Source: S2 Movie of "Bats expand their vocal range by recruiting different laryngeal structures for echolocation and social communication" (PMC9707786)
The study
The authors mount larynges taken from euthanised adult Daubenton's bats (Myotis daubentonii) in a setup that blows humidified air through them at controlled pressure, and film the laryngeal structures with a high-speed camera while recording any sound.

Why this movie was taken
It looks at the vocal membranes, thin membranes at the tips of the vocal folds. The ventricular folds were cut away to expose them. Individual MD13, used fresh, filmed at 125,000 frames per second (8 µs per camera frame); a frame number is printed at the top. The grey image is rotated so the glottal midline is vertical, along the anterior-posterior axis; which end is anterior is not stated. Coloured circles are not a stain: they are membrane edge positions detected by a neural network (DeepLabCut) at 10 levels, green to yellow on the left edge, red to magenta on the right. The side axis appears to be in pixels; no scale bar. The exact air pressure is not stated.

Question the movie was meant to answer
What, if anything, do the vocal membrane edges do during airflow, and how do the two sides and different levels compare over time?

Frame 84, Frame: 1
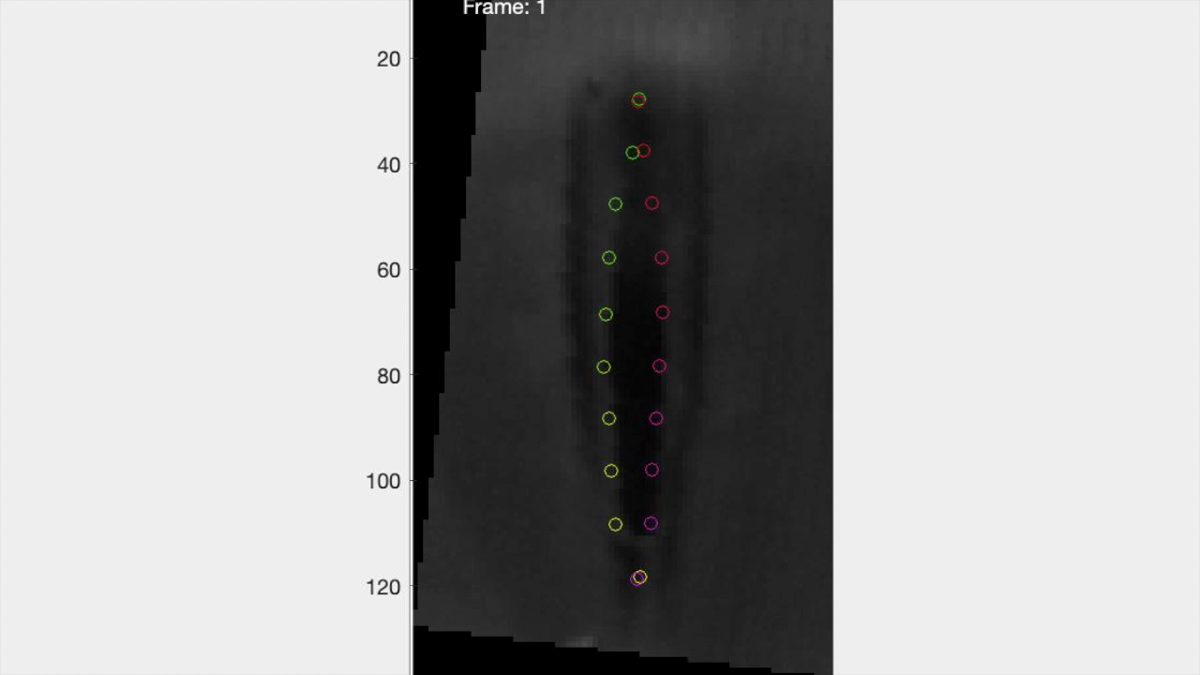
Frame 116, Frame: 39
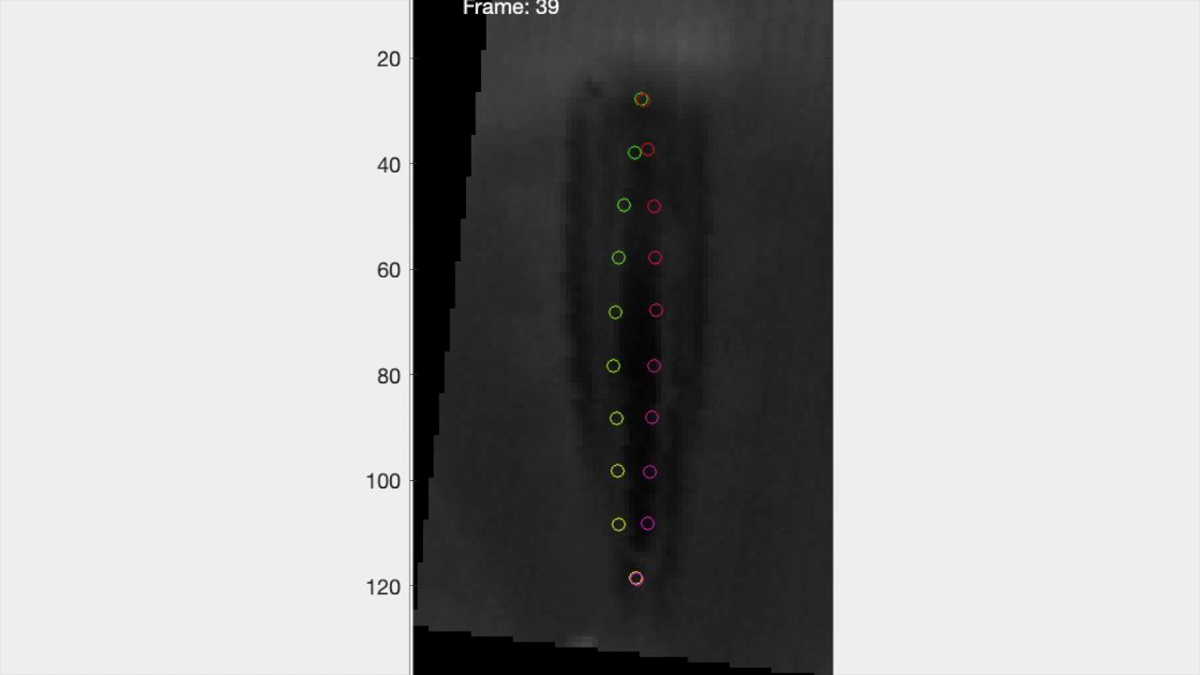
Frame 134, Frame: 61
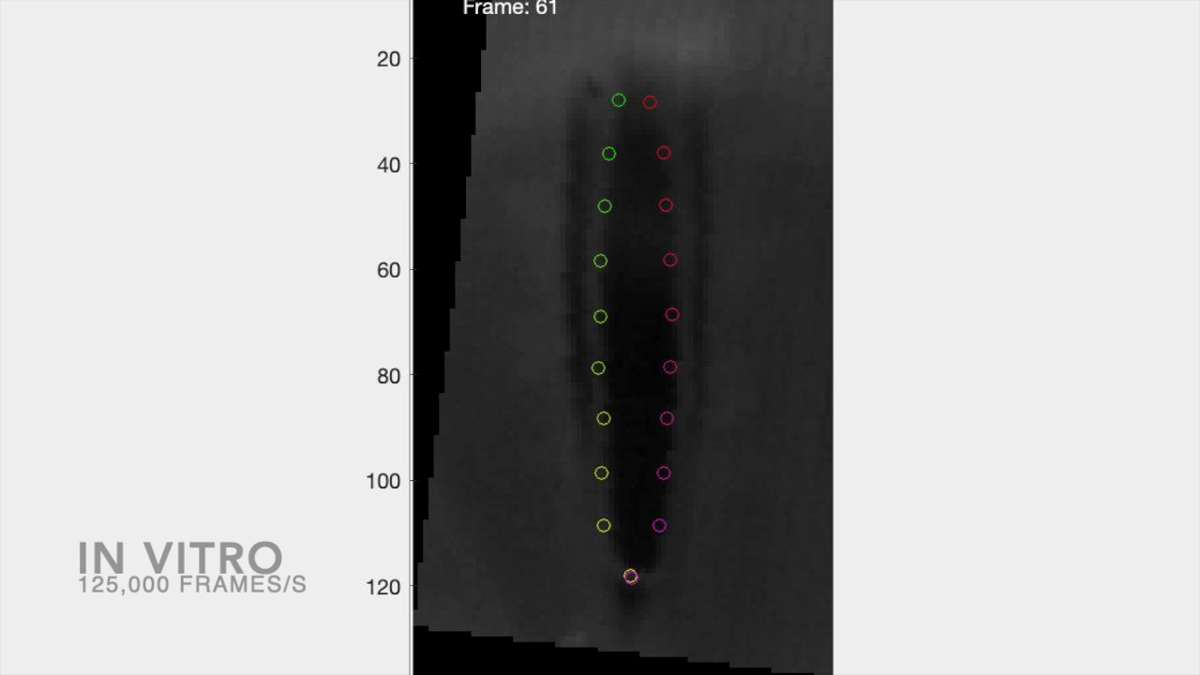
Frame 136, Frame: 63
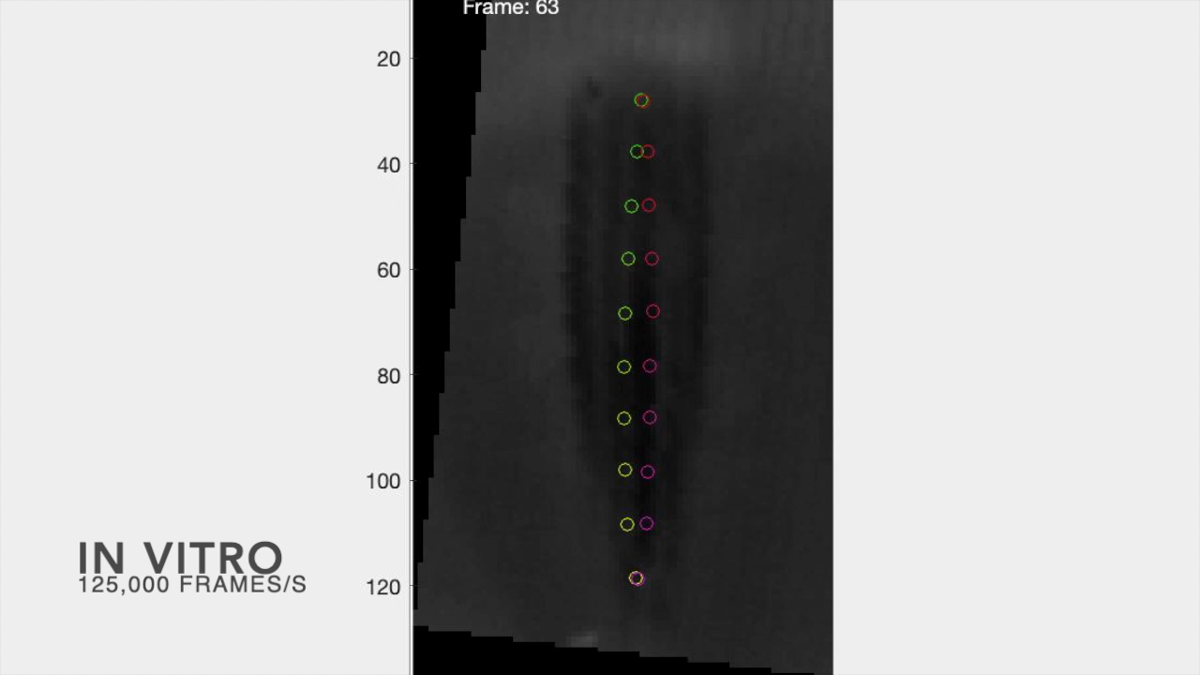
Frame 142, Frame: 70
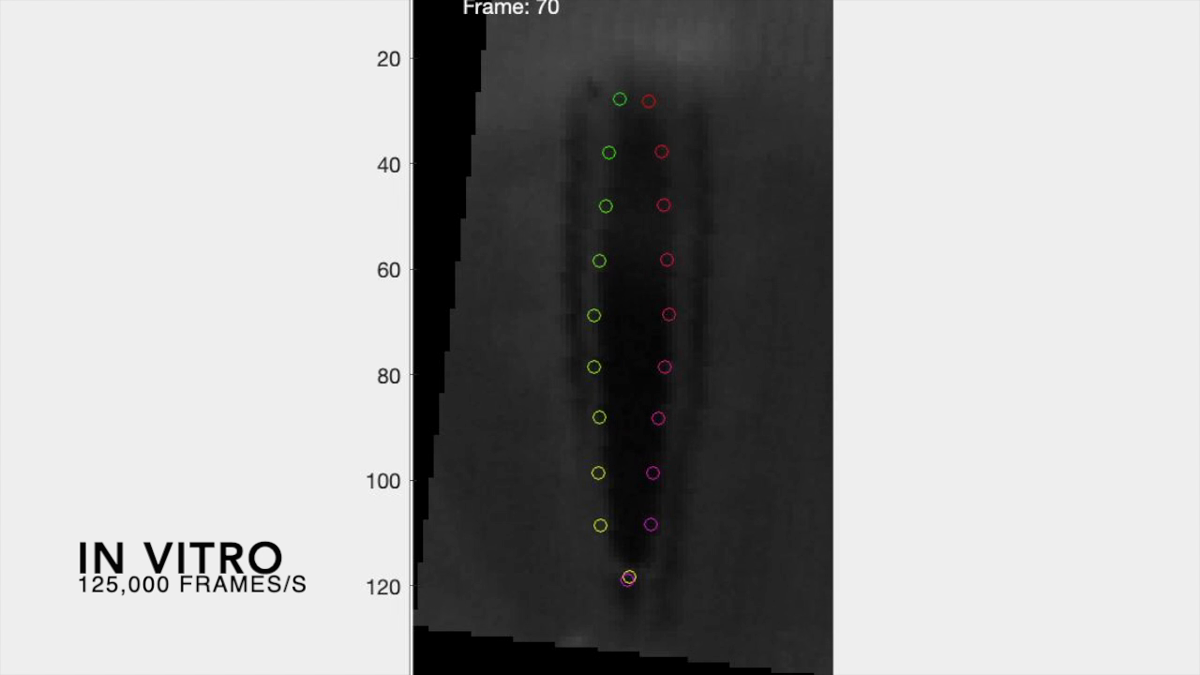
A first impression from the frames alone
Growth becomes one-sided before contact: the open width stops growing while closing keeps deepening. Seen: maximum mid-length gap is about the same from around Frame 51 (file 126) onward, while the minimum falls from over a third of that width to near zero by Frame 103 (file 169). So the outward swing is limited some ten cycles before the edges first meet, and the mean gap shrinks. Inference: contact cannot be what first limits outward motion. A stiffening outward stop, lateral wall, or a falling mean gap caused by glottal pressure could do it. This changes the notes' guess that contact sets the plateau.

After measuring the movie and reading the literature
Bat vocal membranes slow opening before mid-slit contact
In one vibration onset of one isolated bat larynx, the tracked middle of the slit between the vocal membranes nearly stopped opening wider while each cycle still closed it further, for about nine cycles before the edges first met there.

When this isolated bat larynx begins to sing, its membranes first tremble about an open slit, then swing wider until they meet. The first reader proposed that outward swing stops growing well before contact while inward swing continues. In this single onset I find that at mid-length, later and more gradual than stated. What causes it is untested: no pressure, second onset or side view exists here.

The movie is awkward. Every sixth camera frame is missing and a 24-26 kHz oscillation gives about five camera frames per cycle. I located all twenty markers in all 250 images and fitted the cycle shape. To Frame 55 mid-gap growth is symmetric: maximum up 15 px, minimum down 17. From 55 to 97, before any moving level touches, the maximum rises 7 and the minimum falls 20; five of eight moving levels show this excess with intervals clear of zero. One end level shows the reverse. Symmetric growth simulated with the same sampling keeps widening. Mid-length edges meet at Frames 113-118, about nine cycles after the bend; near-end levels touch from Frame 98. The ends keep opening after the middle levels off.

One check weakens the result. Measured without markers, the dark gap also slows its opening, but the one-sided excess is significant at only one of three thresholds, and the mean shift is a third to a half of the marker value or less. Translucent membranes make that measure understate closing, yet the size of the asymmetry depends on the authors' tracking.

In the marker data the excess equals about twice a 6 px fall in cycle-mean gap, carried by the left edge and not the right, while each side's own amplitude grows. I favour an inward mean shift linked to amplitude, perhaps aerodynamic. A lateral stop remains possible: the ceiling holds even late, when closure is incomplete. Against it, the left edge still creeps outward, short of the visible border, and the waveform lacks a quadratic stiffening spring's sharp crests, a weak test. A membrane flap turning out of view (Fig 1) is not excluded. A growing left-right lag costs a little opening but makes no asymmetry.

The paper plots gap over time in Fig 2e; I found no discussion of envelopes or contact, nor in its other figures and tables. Human onset work describes sigmoidal growth clipped upon contact; marmoset membrane work addresses other questions. The other movie has no onset.

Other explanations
1. Outward stiffening or lateral stop, about 25%. For: the ceiling of about 70-77 px persists to the end, even at F255-299 when the minimum is back at 12-14 px, and a simulated wall also lowers the mean (53 to 47). Against: the left edge still creeps outward (598.9, 596.6, 593.9, 593.2, 591.4) and stays short of the dark border at about 575-580. A quadratic stiffening spring predicts a second-harmonic phase near 0 degrees; measured late phase about 110 (93-127). That test is weak: third harmonics alias onto the second and the wall simulation gave no stable phase.

2. Projection or occlusion of a flap turning out of the image plane, about 15%. Fig 1 shows the membrane as a thin flap on the fold; one top view cannot exclude this.

3. Marker bias exaggerating the closing side, about 10% as the main cause. For: the marker-free result above. Against: marker and dark-gap widths correlate at r = 0.97 (0.98 in the open half), and the slowing of opening is seen without markers.

4. Contact at the ends passed to mid-length, about 10%. Levels 1 and 10 read closed from the start, but moving levels touch only from F98, after the bend.

5. Growing left-right lag, a contributor only: about -20 to -45 degrees at mid-length, costing about 2.5 px of gap amplitude in both directions, so it cannot make the asymmetry.

6. Phase-locked sampling, under 5%: synthetic control rejects it.

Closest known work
Nearest, PMC11851932 (opened): review of human voice onset. Same: oscillation about paramedian axes grows over 2 to more than 30 cycles; glottal-area peaks rise as a sigmoid. Different: it says the signal is clipped and amplitude falls slightly upon contact; the parts read do not separate opening from closing envelopes or report a falling mean gap.
PMC4811624 (opened): envelope fits to human glottal-area peaks. Same: saturating onset. Different: peaks only, and the filtered version removes the offset, the quantity that shifts here.
PMC6785551 (opened): marmoset vocal membranes, excised larynx, high-speed imaging. Same: membrane vibration and glottal dynamics shown. Different: passages read concern frequency, threshold pressure, stiffness and efficiency, not the onset envelope.
PMC9707786 (source, opened): plots the gap, no envelope analysis.
Listing only, not opened: PMC12188125, PMC11966155.
Left as new: opening and closing envelopes separated, level by level, in one bat vocal-membrane onset. Searches cover open-licence papers only.

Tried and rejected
Raw extrema alone: unsafe at 5 frames per cycle. Fits past F105: impossible negative minima, discarded. One-harmonic fit: residual sd 3 px, discarded. Marker-free widths at y=232 failed and closed-phase widths at y=444 were unreliable. Marker-free envelope at y=339: confirms slower opening, but supports the one-sided excess at only 1 of 3 thresholds. 15-frame-window means against amplitude: too scattered to use. Second-harmonic phase: only argues against a smooth quadratic spring. S1 as second onset: contains none. Fig 2e envelopes: too coarse.

